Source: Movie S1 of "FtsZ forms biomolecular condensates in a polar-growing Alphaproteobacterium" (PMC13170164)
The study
FtsZ is the bacterial tubulin homolog that assembles into filaments and organizes the division machinery. A. tumefaciens is a rod-shaped bacterium that grows from one pole, and its FtsZ has an unusually long disordered linker. Earlier work saw this FtsZ at midcell and as foci at cell poles. The authors study the physical nature of such FtsZ structures with purified protein and in living cells.

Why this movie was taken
To watch several FtsZ foci in the same cell over time. A. tumefaciens strain WM7687 carries a plasmid with IPTG-inducible FtsZ fused at its C-terminus to the green fluorescent protein mChartreuse. Cells were induced for long (1 mM IPTG, 15 h) and mounted on an M9-glucose agarose pad. Green shows the FtsZ fusion; cell outlines are not separately marked. Single panel, widefield fluorescence timelapse; the printed clock runs from 0 to 890 s over 90 frames, about 10 s apart. Scale bar 2 µm.

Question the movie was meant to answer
How do the position, number and brightness of FtsZ foci behave over several minutes within living cells?

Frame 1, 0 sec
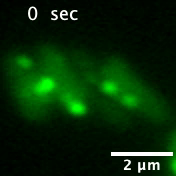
FtsZ is the tubulin-like GTPase that organizes division in these rods: GTP-bound subunits join into filaments, hydrolysis favours their release, and in bacteria generally the filaments gather beneath the membrane at midcell to guide septal wall synthesis. In A. tumefaciens, which elongates from one pole, FtsZ has also been reported as polar foci, and its unusually long disordered linker could support weak, multivalent contacts between molecules.

After 15 h of induction, the cells hold FtsZ–mChartreuse in two pools. A dispersed pool, probably subunits and short oligomers, fills the cytoplasm and faintly reveals several closely packed, partly overlapping cells. A concentrated pool forms five clear foci: two very bright, two intermediate and one dim. The cell furthest along the group appears to carry two foci side by side along one flank, and one of the brightest has a weaker shoulder trailing from it, perhaps a second small assembly. None forms an obvious band across a cell, as a side-on Z-ring would.

One frame cannot tell filament clusters, liquid-like condensates and overexpression aggregates apart, and the foci are near the resolution limit. The coming minutes test whether they stay fixed or move, merge, dissolve, and exchange material with the dispersed pool.

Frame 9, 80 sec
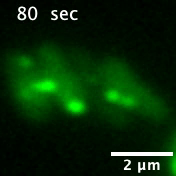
FtsZ assemblies can move and change shape within tens of seconds, rather than all staying anchored. In the cell furthest along the group, the brighter of the two foci holds its place for about 40 s, then travels roughly 0.3 µm toward its partner. Their centres close from about 0.8 to 0.5 µm, and signal now bridges them. Neighbouring foci do not shift with it, so this is not stage drift. The bridge could be FtsZ linking the two assemblies or simply blur overlap; two peaks remain, so they have not fused.

The bright focus near the opposite end of the group is a short streak about 0.6 µm long. It does not lengthen, but its axis turns by about 25°, as a bundle pivoting or a soft body reshaping could produce. A faint FtsZ patch flickers just beyond its outer end from about 10 s, close to the cytoplasmic level. The weak shoulder beside the other bright focus fades while that focus stays compact; its FtsZ may have joined the focus or dispersed. The dimmest focus also weakens, through subunit loss, defocus or bleaching.

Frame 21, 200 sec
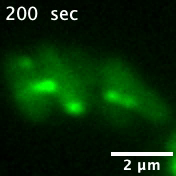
The FtsZ assemblies are now staying in place while their internal distribution keeps shifting, so closeness alone does not make them fuse. In the furthest cell, the paired foci remain about 0.5 µm apart and joined by signal for two minutes, but their balance changes: the initially dimmer partner matches or exceeds the other around 140–180 s, then the first leads again at 200 s. Uniform bleaching cannot explain that reversal. FtsZ may be redistributing between linked clusters, or each may be moving slightly in depth. Liquid droplets in free contact would usually coalesce, so a membrane tether, filament framework or slow material could be holding these apart.

The streaked focus alternates between about 0.5 and 0.7 µm long, a fluctuation without steady growth. The faint patch beyond its outer end shows again as a separate weak maximum at 120 and 170 s, so some FtsZ gathers there without being part of the streak. The other bright focus barely moves but ends dimmer, by subunit loss, bleaching or defocus. The faintest focus persists, so its earlier weakening was not the start of rapid dissolution.

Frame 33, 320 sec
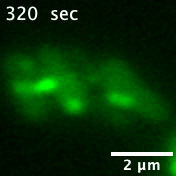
FtsZ now redistributes in different ways within neighbouring assemblies, so the foci are not following one common course. In the furthest cell, the paired foci give way to a single elongated body about 0.9 µm long. They blur together at 220 s, show two peaks again by 230–250 s, then lose the dip between them from about 260–280 s, with only a trace of it at 320 s. This could be slow coalescence or the gap filling with FtsZ, but the earlier reversal and the resolution limit keep fusion provisional. A liquid droplet would be expected to round up after fusing; this body has not, which suggests slow material, filament order or membrane attachment.

The streaked focus shortens and dims by 220 s, then brightens again. From 280 s a weak arm of FtsZ fills in between it and the place where the faint patch had flickered, while its bright head stays put. FtsZ may be extending as a bundle, or a new assembly may be growing beside the head. Meanwhile the other bright focus dims and broadens, and the faintest nearly melts into the dispersed pool. The whole field turns hazier from 280 s, so a shift in focus probably contributes to these two changes and to the lost dip, but not to the head's gain.

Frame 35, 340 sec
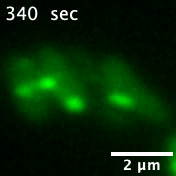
FtsZ beside the streaked assembly now condenses into a body of its own, so the number of foci can rise as well as fall. At 320 s the weak arm was still nearly continuous with the bright head. By 330 s signal gathers at the arm's outer end, and by 340 s that end is a distinct focus about 0.8 µm from a shorter, more compact head, with a faint bridge between them. The arm may have split, as when a soft condensate necks or a filament bundle thins. Equally, a separate assembly may have grown up where a faint patch had flickered in the first three minutes, with blur forming part of the bridge. With cell borders unmarked, the movie cannot yet say whether the two share a cell.

The other bright focus regains brightness and compactness in 20 s. The field-wide haze clears over the same 20 s, so return to focus is the simplest reading, though recruitment of FtsZ could add to it; its earlier dimming was not permanent loss. The elongated body in the furthest cell also sharpens slightly, but it remains a single body and has not rounded up.

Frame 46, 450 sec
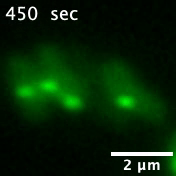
The FtsZ body in the furthest cell now becomes compact, the step that was missing when its two foci merged. It shortens from about 0.75 to 0.55 µm between 350 and 360 s, and by 380 s it is a single focus about 0.5 µm long that persists to 450 s, near the size that blur gives any compact focus. One end draws in while the other barely moves. Its peak rises by roughly a third above the surrounding signal while its total signal stays about the same, as expected if the same FtsZ is gathered into a smaller body. With the earlier approach and bridging, this makes coalescence the likeliest reading and argues against simple loss from the retracting end. The collapse is abrupt after more than a minute of little change, as if something held the body stretched and then let go; a filament bundle tilting in depth could look similar.

The outer new body stays about 0.8 µm from the head and becomes brighter and more compact by 400 s. The head dims between 360 and 400 s, recovers by 420 s, and dims again by 450 s while the new body changes little, so the two do not simply trade material. The dimmest focus disappears into the cytoplasmic pool by about 400 s. It loses far more than the field as a whole, so disassembly or defocus explains it better than bleaching.

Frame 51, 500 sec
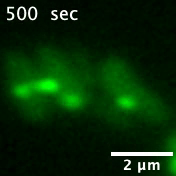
FtsZ builds up again in the head beside the newer body. The head brightens between 450 and 470 s and stays at or above the display limit to 500 s, so any later gain would be hidden. It also lengthens toward the newer body, from about 0.45 to 0.6 µm, and the bridge between them strengthens. Their peaks still sit about 0.75–0.9 µm apart, so they have not joined.

The newer body does not dim as the head gains; it holds steady or brightens slightly. The head's gain is therefore not visibly paid for by its partner. FtsZ may be joining from the dispersed pool, and a shift of the head into focus could add to it. Cell borders are unmarked here; if the two bodies lie in neighbouring overlapping cells, transfer between them would be impossible and the bridge would be blur.

The other bright focus meanwhile dims and broadens, so whole-field refocusing cannot explain the head's gain. The compact body in the furthest cell stays single, slightly dimmer, which supports a lasting merger.

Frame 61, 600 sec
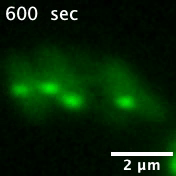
FtsZ signal drains from the link between the head and the newer body, leaving them more clearly separate than at any time since the newer body appeared. The link does not simply decay: it thins at 540 s, fills again at 560–570 s, thins by 580 s and is faint at 600 s. The whole field is hazy at 560–570 s, so part of that refilling is blur, but the final loss outlasts the haze. The head shortens and by 600 s loses the brightness it had gained. The centres fluctuate around 0.9 µm apart without a lasting change. FtsZ in the link may have retracted into the ends or dissolved into the dispersed pool. Since neither end brightens, loss, bleaching or a shift in depth must offset any retraction.

The neighbouring bright focus recovers brightness by 510–550 s, dims during the haze, and is bright and compact again at 580–600 s. The second dip and recovery are probably changes of focus; the first gain could be recruitment. It lies close to the head but remains distinct. The merged body in the furthest cell stays single, now for over three minutes, which strengthens the case for lasting coalescence.

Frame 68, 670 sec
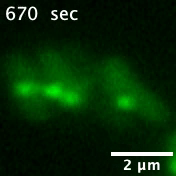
FtsZ assemblies are drawing together again, this time the head and the neighbouring bright focus. Their centres close from about 0.8 to 0.5 µm, in steps: most of an early approach by 620–630 s, a reopening at 640 s, then closer contact from 650–660 s. The head does most of the moving, about 0.2 µm toward its neighbour and away from the newer body's side, while the merged focus in the furthest cell stays put, so stage drift cannot explain it. Signal now fills much of the gap, but two peaks remain, so this is contact or blur rather than fusion.

The balance within the pair also reverses: the neighbour leads at 620 s, then dims and broadens while the head becomes brighter. FtsZ could be passing between them if they share a cell, though tilt in depth would look similar.

The newer body brightens until about 640–650 s, then fades slightly. A faint link to the head shows at 670 s, but the field is slightly hazier then, so this need not mean the two have rejoined.

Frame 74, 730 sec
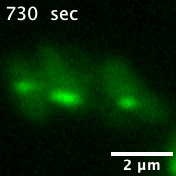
FtsZ from the head and its neighbour now joins into one body, a second apparent coalescence and a faster one than that in the furthest cell. The two peaks persist until 700 s as their brightness evens out. The dip between them then fills by 710 s, and by 720 s there is one peak, lying between the former two. Material has therefore probably mixed, or the bodies have slid over each other, rather than merely touching end to end.

The body shortens at once, from about 1.0 µm at 710 s to 0.8 µm at 720–730 s, as its head-side end draws in and its axis turns by roughly 10°. It is still clearly elongated, which fits a viscous condensate early in relaxation or bundles aligning side by side. Overlap at different depths could also give one bright peak, so lasting unity is the test.

The newer body dims and its signal toward the head fades by 730 s as the head moves away from it. Loss, bleaching or defocus could each dim it; nothing shows its FtsZ entering the merger. The earlier merged body stays single.

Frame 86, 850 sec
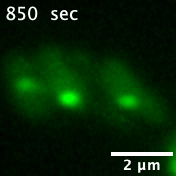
The second merged FtsZ body now becomes compact and stays single, which passes the test of lasting unity and makes true coalescence the better reading than overlap at different depths. It shortens from about 0.8 µm to 0.6 µm by 790 s, as the former head side draws in and the opposite end barely moves. Its core brightens as it contracts, up to the display limit, as expected if the same FtsZ is packed into a smaller outline; the first merger showed the same gain. This body took about 80 s to become compact after joining, the first about 100 s, and both shortened partly in abrupt steps. That fits viscous relaxation that is resisted at times by filaments or attachment. A bundle folding or tilting in depth could still mimic it.

The newer body extends a weak arm toward the merged focus at 750 s, then withdraws it and ends dimmer and more diffuse. A faint FtsZ patch appears further up the overlapping cells from 770 s and fades by 850 s, as one did there briefly around 400 s, through transient assembly or passage through focus. The furthest cell's merged body persists and brightens again from about 770 s, so its earlier dimming was not only bleaching.

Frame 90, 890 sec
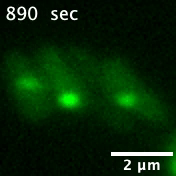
FtsZ in both merged bodies stays together to the end, so neither merger reverses. The second stays compact, about 0.6 µm long, and close to its earlier brightness. It has reached a compact shape and held it, as a relaxed condensate would, although blur hides whether it is truly round. The furthest cell's body is also single and holds the brightness it had regained.

The newer body keeps fluctuating: it lengthens toward the merged focus at 860 s, is shorter and fainter by 880 s, then broadens again, without net growth. The dispersed pool now hints at separate rods. This body lies partway along one, and the merged focus near the end of its neighbour, with a dark trough between them close to where the head used to sit. They probably lie in different cells, so direct FtsZ exchange between the newer body and the head is doubtful, and the newer body more likely assembled on its own.

Five foci have become three through two apparent mergers, one new body and one disappearance. Dynamic, fusing FtsZ bodies fit better than rigid aggregates, but without recovery measurements, liquid state remains an inference.

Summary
FtsZ, the tubulin-like GTPase of division, here occupies a dispersed cytoplasmic pool and concentrated bodies that move, deform and join. No focus forms a clear band like a side-on Z-ring. Five foci are present at 0 s. In the furthest cell, two foci approach by 80 s and stay linked about 0.5 µm apart to 200 s. They become one elongated body by 320 s, which collapses to a compact focus by 380 s and stays single. In the neighbouring group, a new body is distinct by 340 s beside a streaked assembly, where a faint patch had flickered since about 10 s, while the dimmest focus vanishes by about 400 s. From 600 s the head of the streaked assembly approaches the adjacent bright focus. They join at about 710–720 s, and the product is compact by 790 s, persisting to 890 s. Three foci remain, one faint and diffuse. Slow coalescence of viscous condensates fits best; bundle rearrangement, movement in depth and overexpression effects remain possible.

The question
The movie answers partly. FtsZ foci are mobile over fractions of a micrometre, and their number falls from five to three through two apparent mergers, one new body and one disappearance (0, 320, 340, 500, 670 and 890 s). Both merged bodies persist, for about 500 and 170 s. Both brighten at the core as they compact, and the first does so with little change in total signal, as expected if the same FtsZ is packed more tightly. Overall signal falls by about a quarter, probably mostly bleaching. Individual foci rise and fall independently, so bleaching or whole-field refocusing cannot explain it all, although hazy spells at 280–330 and 560–570 s do account for some dimming and apparent links. The movie leaves uncertain which foci share a cell, because outlines are unmarked, and whether brightness tracks FtsZ amount, because there is one focal plane and the brightest foci reach the display limit. It cannot prove a liquid state.

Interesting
1. FtsZ foci in the furthest cell stay linked for minutes before merging, and both merged bodies take roughly 80–100 s to become compact, partly in abrupt steps of about 10 s. Filaments or membrane attachment could hold a body stretched and then release it. Timing is fairly secure, cause uncertain. Photobleach half a focus, and compare linker-deletion and GTPase mutants.

2. The dimmest focus fades as the newer body brightens, around 280–400 s, perhaps within one rod. It loses far more than bleaching would remove. FtsZ could be passing through the dispersed pool from smaller to larger bodies, a form of coarsening. Confidence is low, since defocus fits too. Membrane dye and summed z-stacks could test whether loss matches gain.

3. The newer body probably did not split off. A faint patch precedes it, and at 890 s it and the merged focus seem to lie in adjacent rods, with a trough between them close to where the head used to sit. Independent assembly, with blur forming the bridge, is the simpler reading. Confidence is moderate. Membrane-labelled super-resolution imaging would decide, and native-level expression would show whether such bodies occur normally.

